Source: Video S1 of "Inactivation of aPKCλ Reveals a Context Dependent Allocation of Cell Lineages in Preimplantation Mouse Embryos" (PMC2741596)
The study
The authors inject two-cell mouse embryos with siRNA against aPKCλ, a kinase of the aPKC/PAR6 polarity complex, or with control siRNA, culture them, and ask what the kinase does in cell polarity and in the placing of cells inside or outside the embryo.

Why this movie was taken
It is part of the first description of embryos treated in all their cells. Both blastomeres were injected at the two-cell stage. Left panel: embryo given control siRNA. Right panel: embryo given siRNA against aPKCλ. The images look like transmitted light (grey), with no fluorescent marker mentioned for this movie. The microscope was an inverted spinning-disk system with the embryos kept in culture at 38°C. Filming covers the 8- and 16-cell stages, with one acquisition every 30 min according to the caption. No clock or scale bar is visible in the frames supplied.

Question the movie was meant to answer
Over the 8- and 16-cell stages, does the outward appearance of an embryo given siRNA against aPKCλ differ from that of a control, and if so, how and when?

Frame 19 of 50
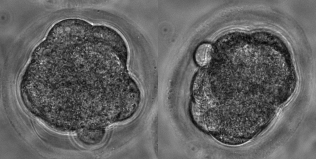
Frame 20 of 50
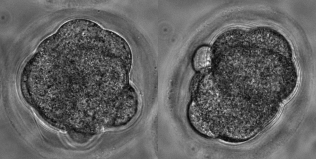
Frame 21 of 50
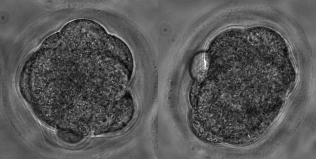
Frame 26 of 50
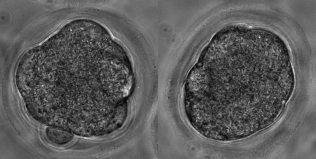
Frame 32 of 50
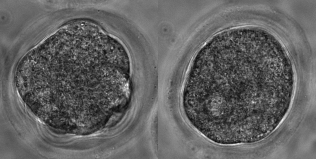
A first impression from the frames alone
Embryo with aPKCλ siRNA becomes smoother than its control and stays so for roughly 12 h. Frames: after its divisions the knockdown embryo loses its notches, is nearly smooth by frame 26 and stays near-round to oval until frame 50, while the control stays lobed and loosens. Established knowledge: smooth contours need wide contacts and high free-surface tension, and the apical domain can restrain actomyosin contractility. Inference: losing aPKC from the free surface might raise tension there or stop outer cells doming. Since aPKC is a polarity kinase, stronger rather than weaker flattening is not the obvious expectation. With one embryo per treatment and a possibly unhealthy control, this is a lead and not an effect.

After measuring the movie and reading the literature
Embryo lacking aPKCλ rounds up into a ball
After its cells divide, one mouse embryo lacking the polarity kinase aPKCλ smooths into a ball while its one control stays lobed, which the source paper already reports in nine embryos per group and attributes to higher surface tension.

The smoothing is real, but it is already in print, and this movie shows only one embryo per treatment. Both embryos divide at about frames 10-18. I outlined them with two methods. In frames 24-34 the knockdown is rounder than the control in 11 of 11 frames by both, and in frames 35-50 in 16 of 16. By the first method circularity is 0.969 against 0.936, then 0.980 against 0.863; by the second 0.953 against 0.899, then 0.968 against 0.763.

Some measurements went against the simple reading. The second method already gives the knockdown a slightly higher value before division, so I cannot say that the two began equal. Neither method follows deep notches well. The control loosens and shows a protruding granular cell from frame 34, which inflates the late gap. What survives is the knockdown's own change: both methods show it rounding after division.

Other movies agree with limits. The fixed knockdown stack S5 is smoother than its control S4, and live knockdown S3 ends smoother than S2 after division, but with only three frames at that point. At the compacted 8-cell stage the S2 control is about as smooth as S3, so the difference belongs to 16 cells.

The paper cites this movie for a 'very compacted aspect', and measures nine embryos per arm: perimeter about 13% smaller, circularity 0.82 against 0.71. Its Figure 3 shows more phospho-myosin and actin at the outer surface and less E-cadherin at contacts, and it concludes that the ball-like shape reflects higher cortical tension rather than adhesion. The first reader's inference is therefore the authors' own. It is supported by staining but not proven: I found no tension measurement, contractility block or siRNA-resistant rescue, and these movies cannot supply one. Two siRNAs removed the protein on blots, and a kinase-dead mutant gave the same shape.

Fewer inner cells, 0.8 against 3.1, may contribute. Weaker E-cadherin speaks against stronger adhesion. The falling area speaks against moulding by the zona, but Table 1 finds alike areas between groups, so that fall is not general. The nearest other paper I opened, PMC11520972, reports fewer inner cells after similar treatments and no outline measurement in what I read.

What is left beyond the print is a gradual time course in one embryo. Its clock is loose, 15 to 30 min per frame, so '12 h' is an upper estimate. Low novelty and low interest.

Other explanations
1. Stronger adhesion: contact E-cadherin is weaker in knockdowns; about 5% as main cause. 2. Unhealthy or dividing control: from frame 34 it has a protruding granular cell and loosens, so it probably (about 60%) enlarges the gap in frames 35-50. It cannot make the knockdown itself round up, and the frame 24-34 gap comes earlier; under 5% as whole cause. Whether the control is dying or entering the next division cannot be told. 3. Fewer inner cells changing outer packing: 0.8 vs 3.1 inner cells at 16 cells (n = 21 and 20); about 15% as main cause, not separable from tension here. 4. Moulding by the zona: area falls as it rounds, against pressing into the shell, though shell contact was not measured; under 5%. 5. Focus or tracing artefact: two methods and the fixed stack agree on the late gap; under 2%. 6. Stage mismatch: both panels divide at about frames 10-18, but cells could not be counted, so a small offset remains possible.

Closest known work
PMC2741596 (source; opened: searched passages, first section, all figures): same movie, same phenotype, same tension explanation. Left as new: only a frame-by-frame outline of one pair. PMC11520972 (opened, searched passages): disrupting aPKCλ or Pard6b reduces inner cells at 16 cells, citing Dard 2009; no outline measurement in the passages read. PMC8282337 (abstract only, not opened): in Drosophila, aPKC releases apical tension through Yurt; same direction, other tissue. Restraint of contractility by the apical domain in mouse blastomeres is recalled from memory and was not checked.

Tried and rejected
First segmentation: took in halo and zona, discarded. Claim of equality before frame 24: dropped, because the second method shows the knockdown already slightly higher. Frame 35-50 gap as effect size: rejected, since the control changes. Area fall as a general effect: rejected, Table 1 areas are alike. Collapse or death of the knockdown: outline stays intact to frame 50, not favoured. Smoother controls never occurring: false, S2 is as smooth at 8 cells.

